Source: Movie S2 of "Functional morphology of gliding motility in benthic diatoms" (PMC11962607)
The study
Diatoms are single-celled algae with rigid silica walls and no appendages; many move on surfaces using the raphe, a slit in the cell wall. The authors film and track single cells of five biofilm-forming species, compare their movement with raphe shape seen by scanning electron microscopy, and build simulations from the tracks.

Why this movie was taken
It is the sample recording for one of the five species, Halamphora sp. (strain CCAP 1050/13), with no added environmental perturbation. The file opens with a title card: the species name and a still image of one cell, apparently an electron micrograph. Live cells then appear bright on black; the paper describes light microscopy on an inverted microscope, so this contrast is probably processed. No fluorescent marker is described. The magenta outline and line appear to mark one tracked cell and its path, but the caption does not explain them. Recordings were 10 min at 1 frame per s; a printed clock gives seconds. Playback is accelerated 50X. No scale bar is visible in the two frames checked.

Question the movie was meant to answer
How do individual Halamphora cells behave on the surface over about 10 min, in path, direction and body orientation?

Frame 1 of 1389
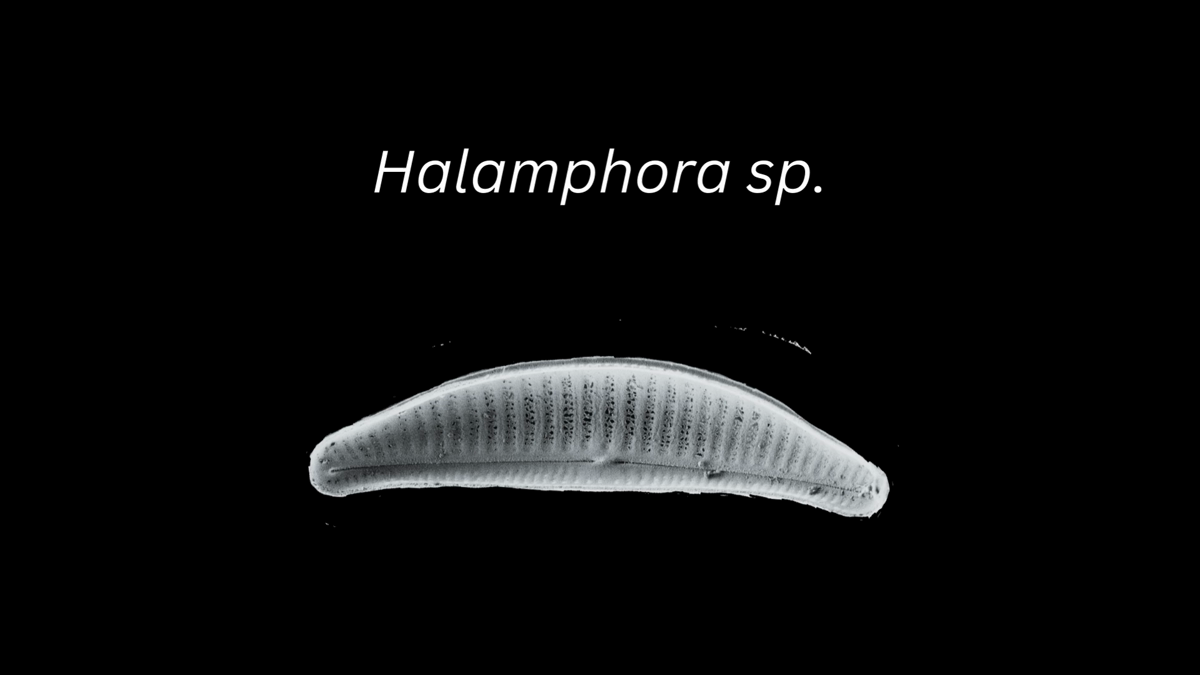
Halamphora glides with no flagella or flexing body, because its protoplast is locked inside a rigid silica wall, and one valve of that wall is what this electron micrograph appears to show. The valve is lopsided, with a strongly arched dorsal margin and a nearly straight ventral one. Rows of pores (striae) cross the broad dorsal side, where they probably serve exchange with the water. The raphe, the slit used for motility, runs close to the ventral edge as two branches that meet at a solid interruption near mid-cell.

In other raphid diatoms, actin bundles lie beneath the raphe, and myosin is thought to pull on adhesive mucilage strands secreted through it. Strands stuck to the surface are driven one way, so the cell moves the other, and it can reverse without turning around. In amphoroid diatoms generally, the valves are tilted so that both raphes face the ventral side, and both may touch the surface at once.

The recording will test how this off-centre, gently curved raphe shapes a cell's path, reversals and body orientation over 10 minutes without added perturbation. For now there is only the still micrograph, which gives the anatomy but says nothing yet about adhesion, speed or direction.

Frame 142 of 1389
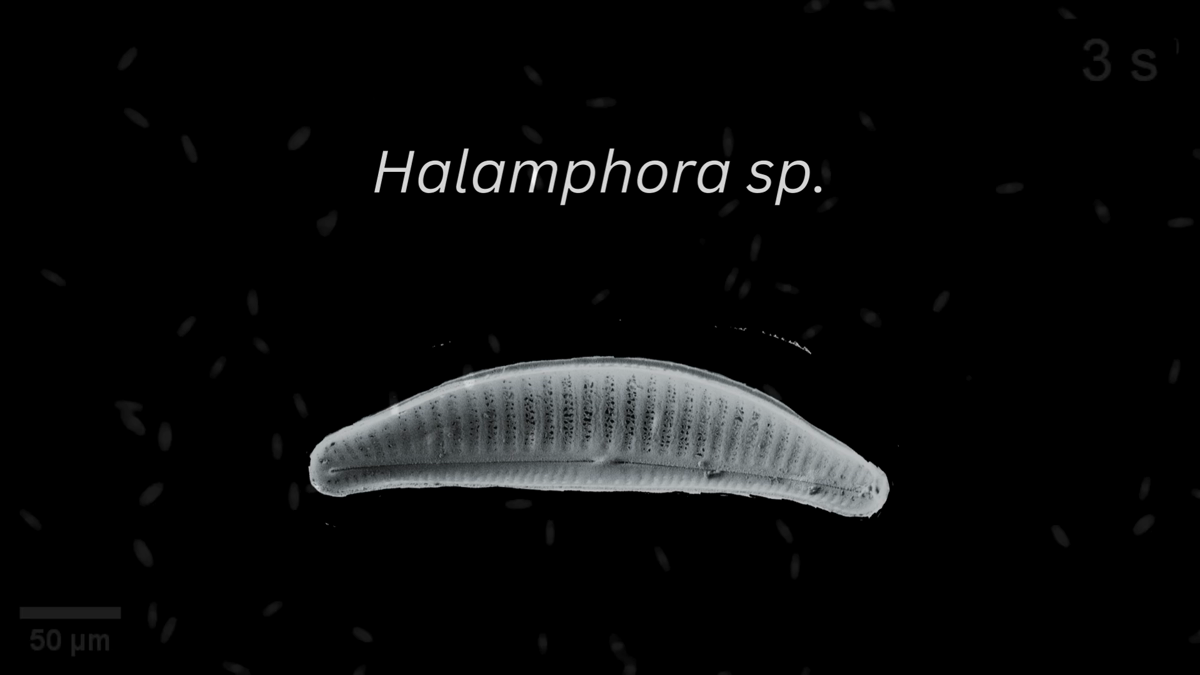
The living Halamphora population now begins to show through the fading micrograph, with the recording's clock at 3 s. The cells are spread over the surface mostly singly, with a few close neighbours and small groups. Against the 50 µm bar, a typical cell is roughly 12–15 µm long, and many gaps are several cell lengths wide, so a gliding cell should have room to move but may still meet others.

Most cells look like symmetrical ellipses, unlike the lopsided single valve. That fits whole amphoroid cells seen from the ventral or dorsal side, where the two tilted valves complete each other's outline. Many are probably lying ventral side down, the posture that would bring both raphes to the substrate, though the raphes cannot be resolved here.

Their long axes point in many directions, with no obvious shared alignment. This is the first view of live cells, so it cannot yet show which are gliding and which are only resting or attached.

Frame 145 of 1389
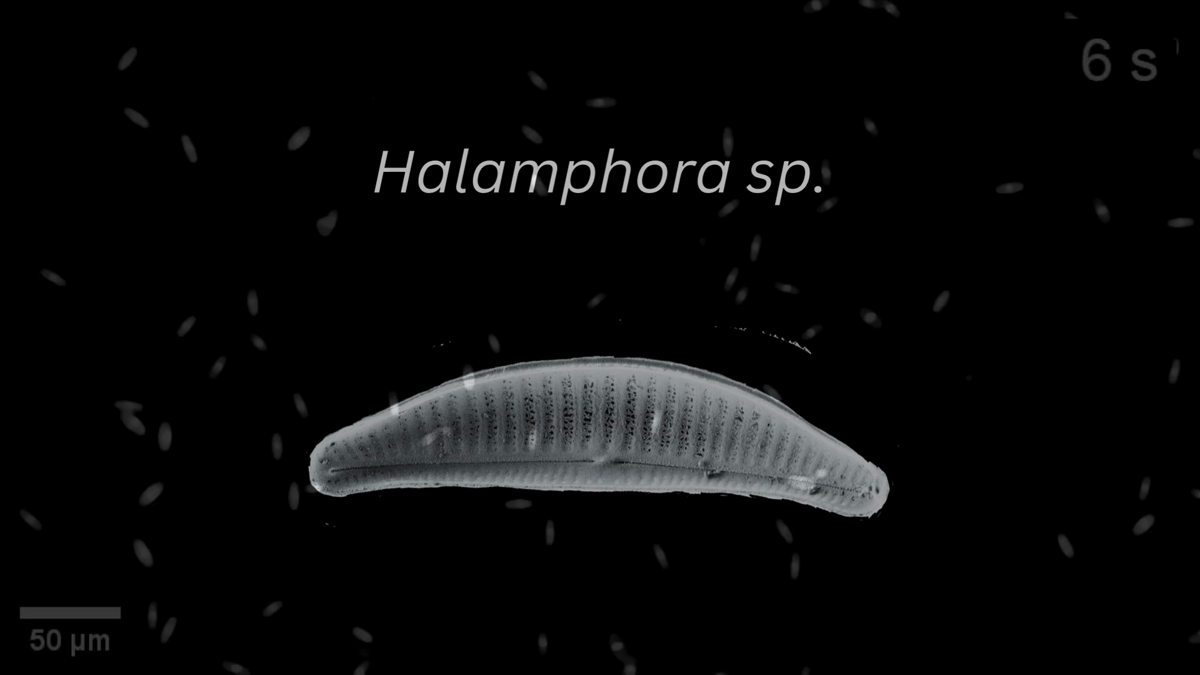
Some *Halamphora* cells are already gliding, while most of their neighbours hold their positions over these 3 s. The clearest mover, in the open area at lower right, advances about 5 µm along its long axis, or just under 2 µm/s. A few cells in the upper half shift roughly 3 µm, also nearly lengthwise and with no obvious turn.

The movers head in different directions among stationary cells, which argues against flow or stage drift and for each cell generating its own traction. Lengthwise travel is what a raphe running from pole to pole should produce, probably by pulling adhered mucilage strands backward along the slit, although neither strands nor raphe can be seen here.

The still cells may be attached with their motors idle, pausing before a reversal, or lying with their raphes off the surface. Three seconds is too short to separate these, or to show whether the paths curve.

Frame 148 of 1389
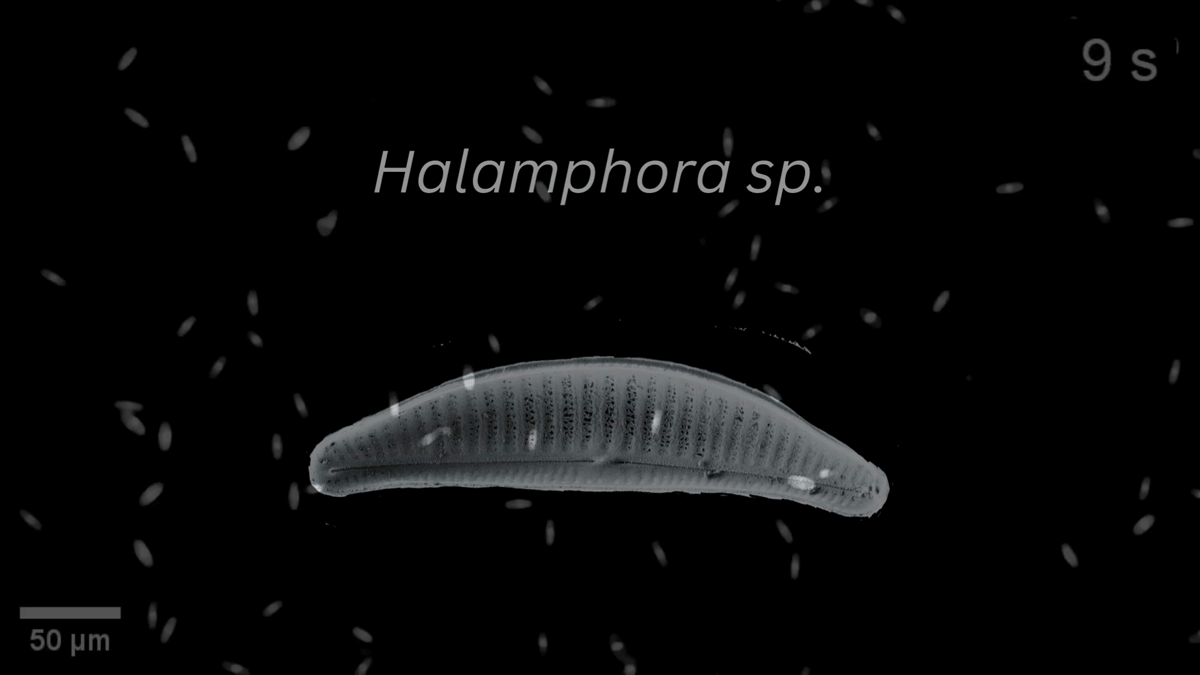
The moving *Halamphora* cells keep their traction going in one direction. The fastest one in the open area at lower right covers another 5 µm or so along its long axis, keeping close to its earlier 1.7 µm/s. A cell at the upper edge covers about 4 µm, and several others, including one just above the valve image, creep lengthwise at about 1 µm/s or less. None clearly reverses or swings its body, and most neighbours still hold their positions.

Steady travel over about 6 s suggests that new adhesive strands engage as old ones let go, with the motors in the working raphe branches pulling mostly the same way. A single strand's pull and release could look jerkier, but 1 s sampling may average that out. The speed differences could reflect how many strands are engaged, how hard they are pulled or how strongly adhesion drags, which position alone cannot separate. Each step is still under half a body length, too short to reveal path curvature.

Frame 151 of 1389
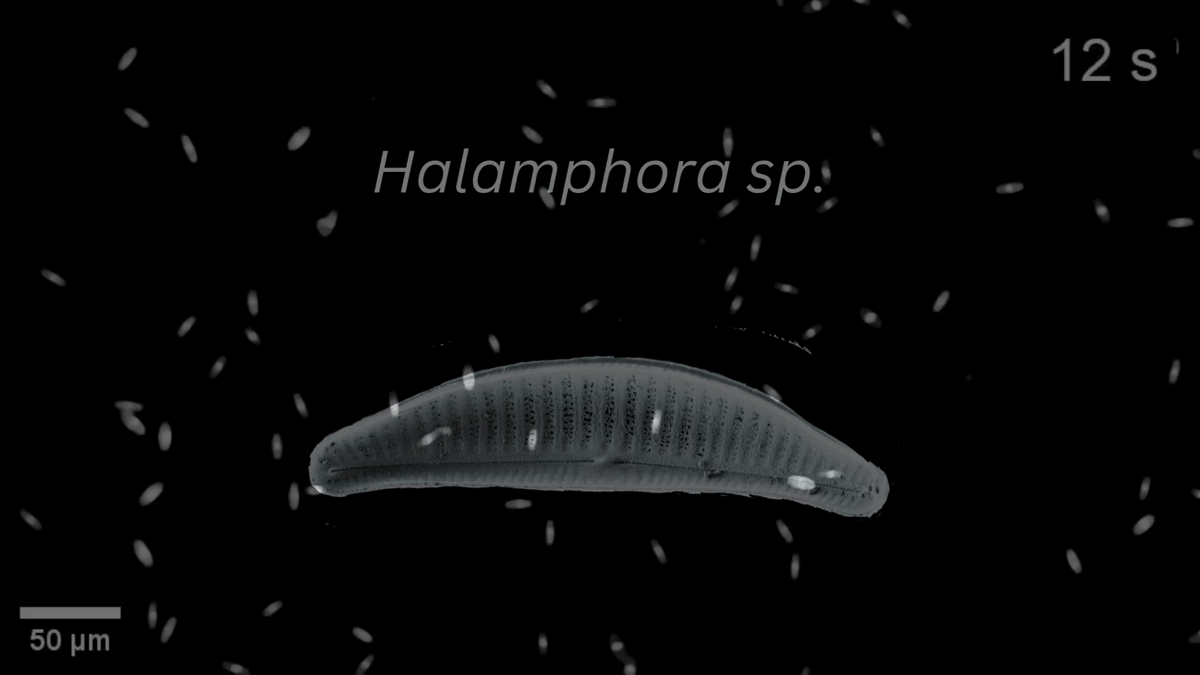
A small *Halamphora* cell beside an upright neighbour, near the valve image's left end, has begun to pivot rather than glide. Between 3 and 12 s its axis turns about 13° clockwise while its centre moves only 1.4 µm, because the pole next to the neighbour stays put and the far pole swings. The simplest reading is that this cell grips the surface near one pole only, so any off-centre pull turns it about that point. An adhesive link to the neighbour could act the same way, though a gap still separates their outlines.

Elsewhere, gliding continues in the established directions without a clear reversal. The lower-right cell and the one at the upper edge each advance about 3.5 µm, nearly lengthwise, or 1.2 µm/s, so the fastest cell has slowed. Several others creep 2–3 µm, including one leaving a larger resting cell near the valve's right end, while most neighbours stay put. Active and idle cells still coexist under the same conditions.

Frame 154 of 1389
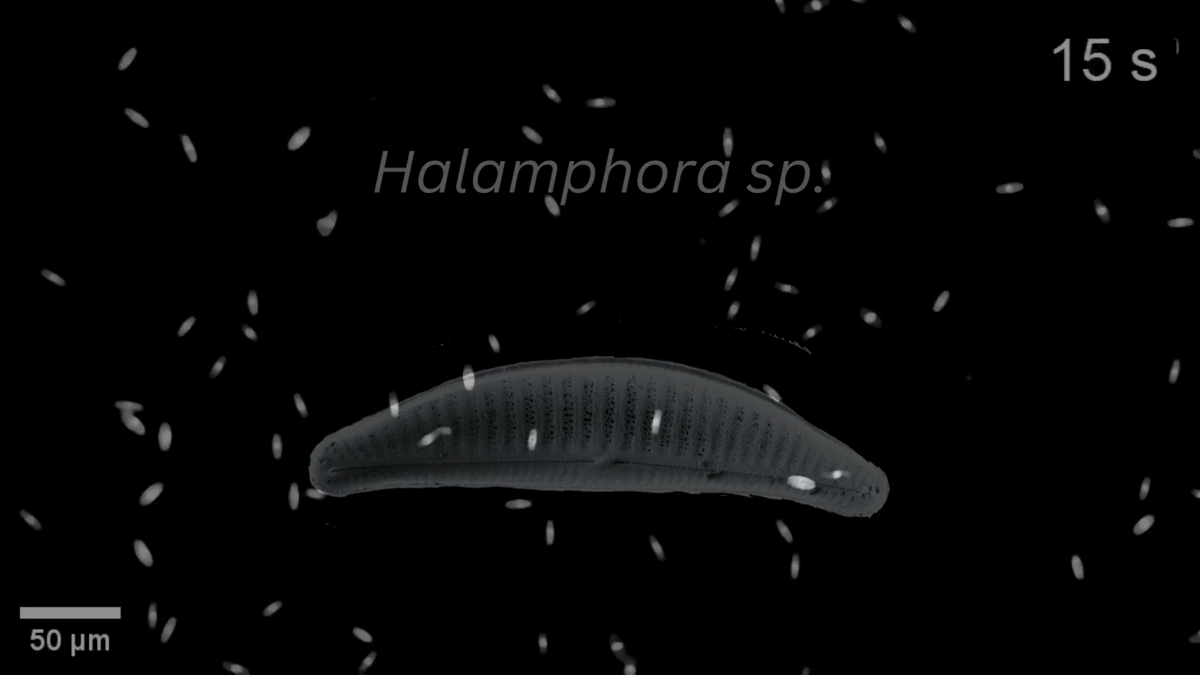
The active *Halamphora* cells keep gliding without a clear reversal, and their headings roughly follow their own long axes. The lower-right cell advances about 3.5 µm, and the cells at the upper edge and around the species name cover roughly 3–4 µm, all near 1.2 µm/s. Several happen to head the same way, but others creep in different or opposite directions and most stay put, so self-generated traction still fits better than flow.

The lower-right cell has slowed from about 1.7 µm/s over the last two intervals and now also swings about 10° clockwise. Slowing together with a small turn suggests that fewer strands are pulling, or that the pull has shifted off-centre along the raphe.

The pivoting cell near the valve's left end turns another 14° clockwise in these 3 s, faster than before. The pole nearest its neighbour still barely moves, which supports a grip at one end.

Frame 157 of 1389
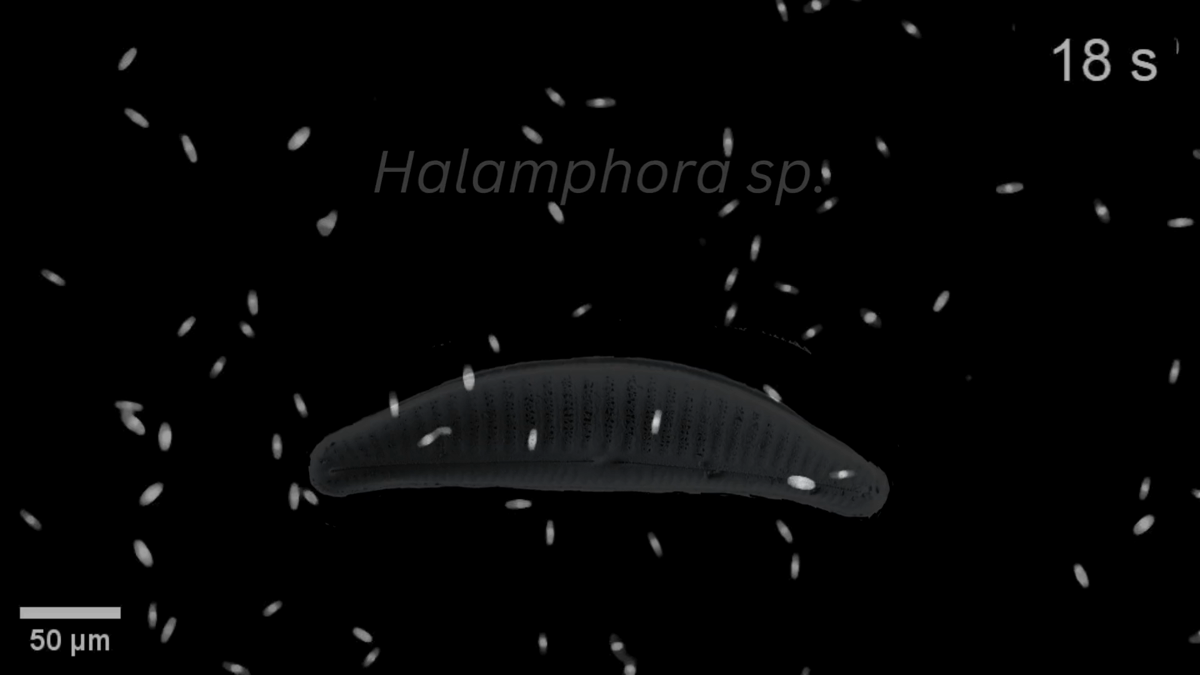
The pivoting *Halamphora* cell near the valve image's left end now sweeps about 32° clockwise in 3 s, and its centre shifts about 3 µm toward its upright neighbour. Since 3 s it has turned roughly 60° while its near pole stayed within about a micrometre and its far pole swept some 10 µm. It has reached its neighbour by swinging round a fixed end, not by gliding straight at it, and most of the turn came before the outlines touched. What accelerates the swing is not shown; a growing pull near the free end or the release of a dragging strand would do it.

The lower-right cell swings back about 11° counterclockwise and recovers to roughly 1.5 µm/s, so its slowdown was temporary rather than the start of a stop or reversal. Its net traction evidently fluctuates over seconds in both strength and direction.

Other active cells hold their headings at about 0.7–1.3 µm/s. The one near the valve image's right end travels another 3 µm lengthwise. Most cells still stay put.

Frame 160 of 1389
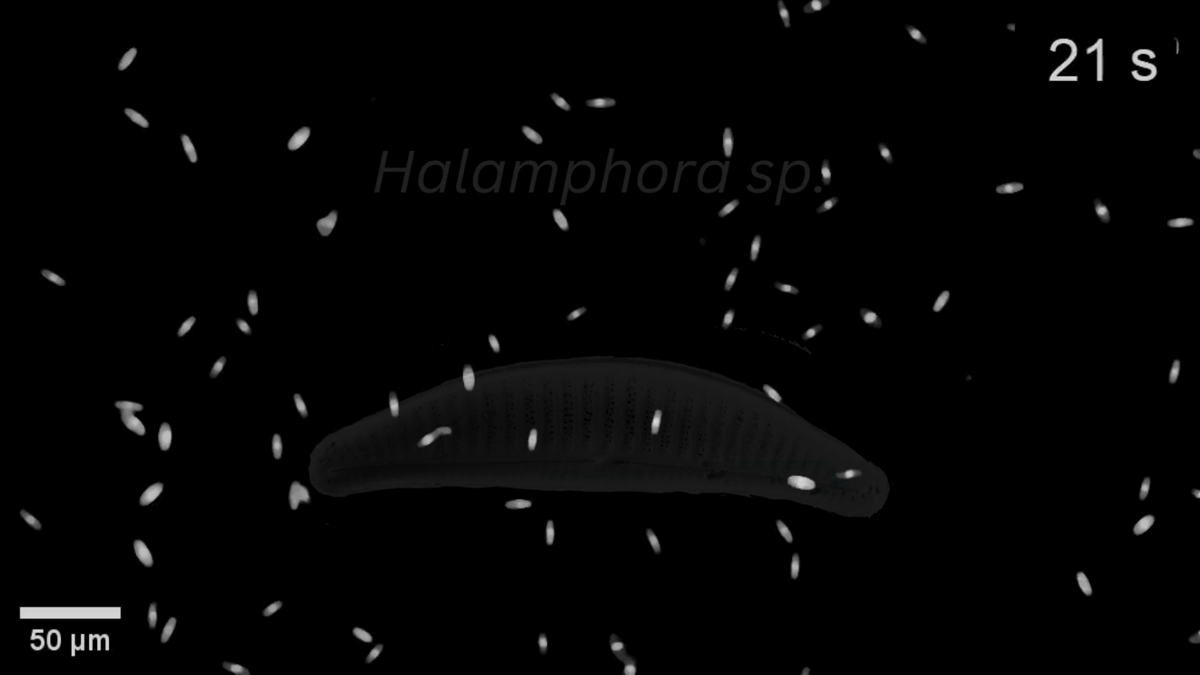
Two *Halamphora* cells have met near the valve image's left end: the swinging cell closes the last narrow gap, and its outline merges with its upright neighbour's into one roughly triangular shape. With no appendages to sense or steer around a neighbour, the cell probably just kept being turned by off-centre traction until the walls touched. The neighbour shows no clear push so far, which would fit firm adhesion, but whether the mover stalls, reverses or slides past is still open.

Elsewhere, gliding stays lengthwise with no clear reversal. The lower-right cell covers about 4 µm (1.4 µm/s), and cells around the species name and at the valve's right end cover roughly 3–4.5 µm. Their similar pace suggests comparable net traction in different individuals. The lower-right cell keeps its axis steady now, so its swing and return a few seconds ago were a brief wobble, not sustained curvature.

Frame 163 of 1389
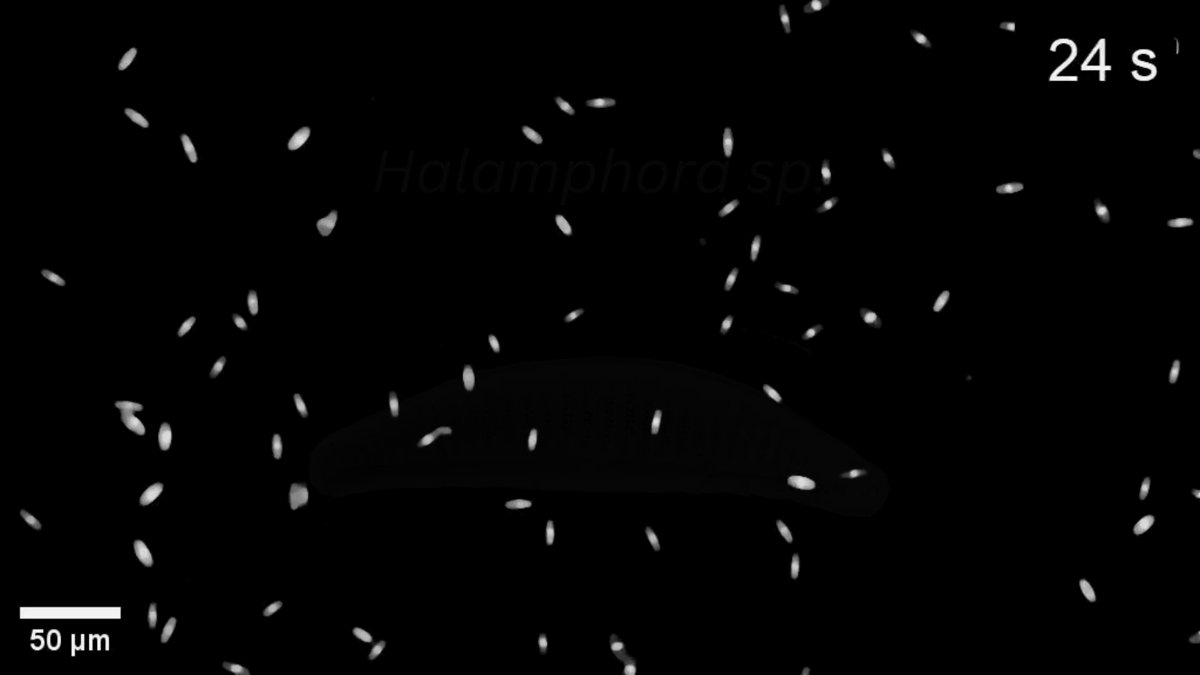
The swinging *Halamphora* cell near the valve image's left end has not been stopped by contact. The merged outline changes from a triangle with a projecting end to a compact block, as expected if the mover is still turning to lie along its neighbour. The joint outline covers about the same area as the two cells did separately, so they are probably packed side by side with little overlap, although a slight ride-up at the edge cannot be excluded. The neighbour shows no clear displacement, which fits firm adhesion.

Elsewhere, motors keep driving cells lengthwise without a clear reversal. The lower-right cell covers about 4 µm (1.3 µm/s), so its speed keeps fluctuating between about 1.2 and 1.8 µm/s. Cells at the upper edge and around the fading name cover roughly 3 µm on similar headings, while a small cell farther left creeps about 2.5 µm the opposite way. Most neighbours remain still, so activity still differs from cell to cell.

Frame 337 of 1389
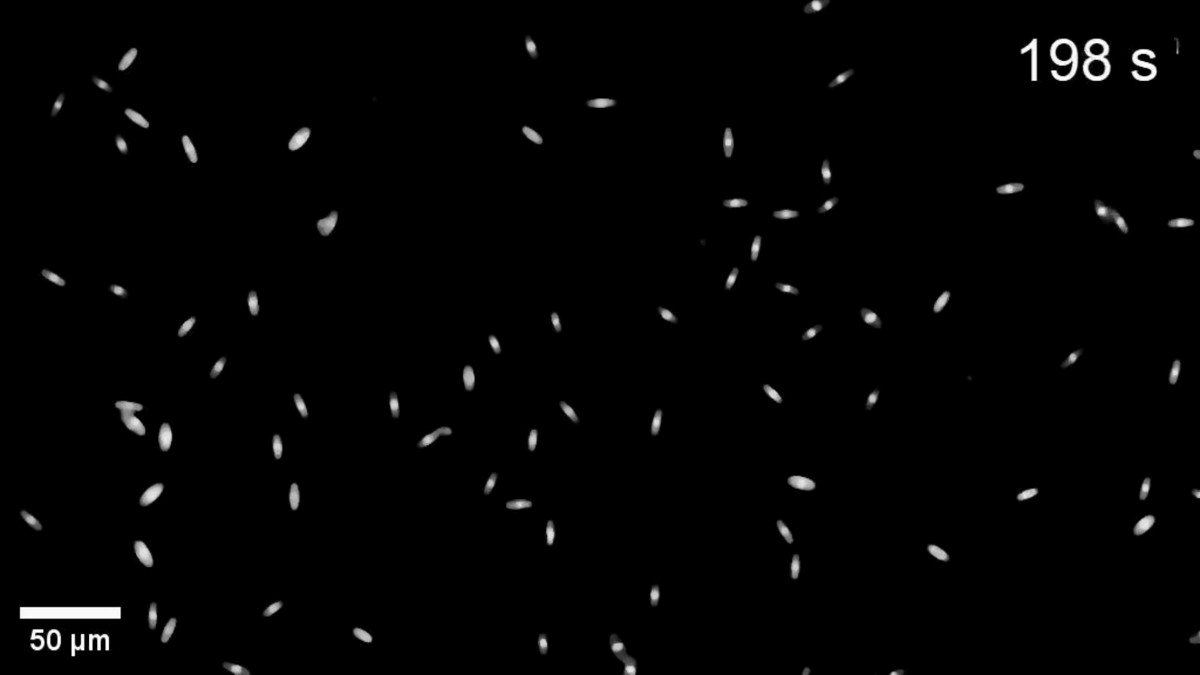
Gliding *Halamphora* cells combine long runs with sharp V-shaped reversals. One elongated cell runs about 245 µm at a nearly constant 1.4 µm/s, bending about 20° counterclockwise; others run at 0.4–1.3 µm/s, and several also bend gently counterclockwise. The sense is not shared, because the cell that collided earlier curves about 50° clockwise as it leaves. Stationary cells keep their angles, so this is not image rotation.

At least three cells reverse in open space: one near the timer at about 75 s, one at the top at about 110 s, and a slow one near the centre at about 84 and 168 s. Each backs off without a U-turn while its axis swings clockwise, by roughly 20–60° within half a minute on either side. The net pull along the raphe probably flips while the grip weakens or shifts, letting the cell pivot.

Contact rarely stops the motors. The collided pair has separated by 33 s, the resting partner unmoved. Another glider meets a resting cell at about 120 s, and that cell swings about 140° counterclockwise as the glider passes. It keeps turning after they part, so its own traction probably contributes. Roughly three quarters of the cells never moved.

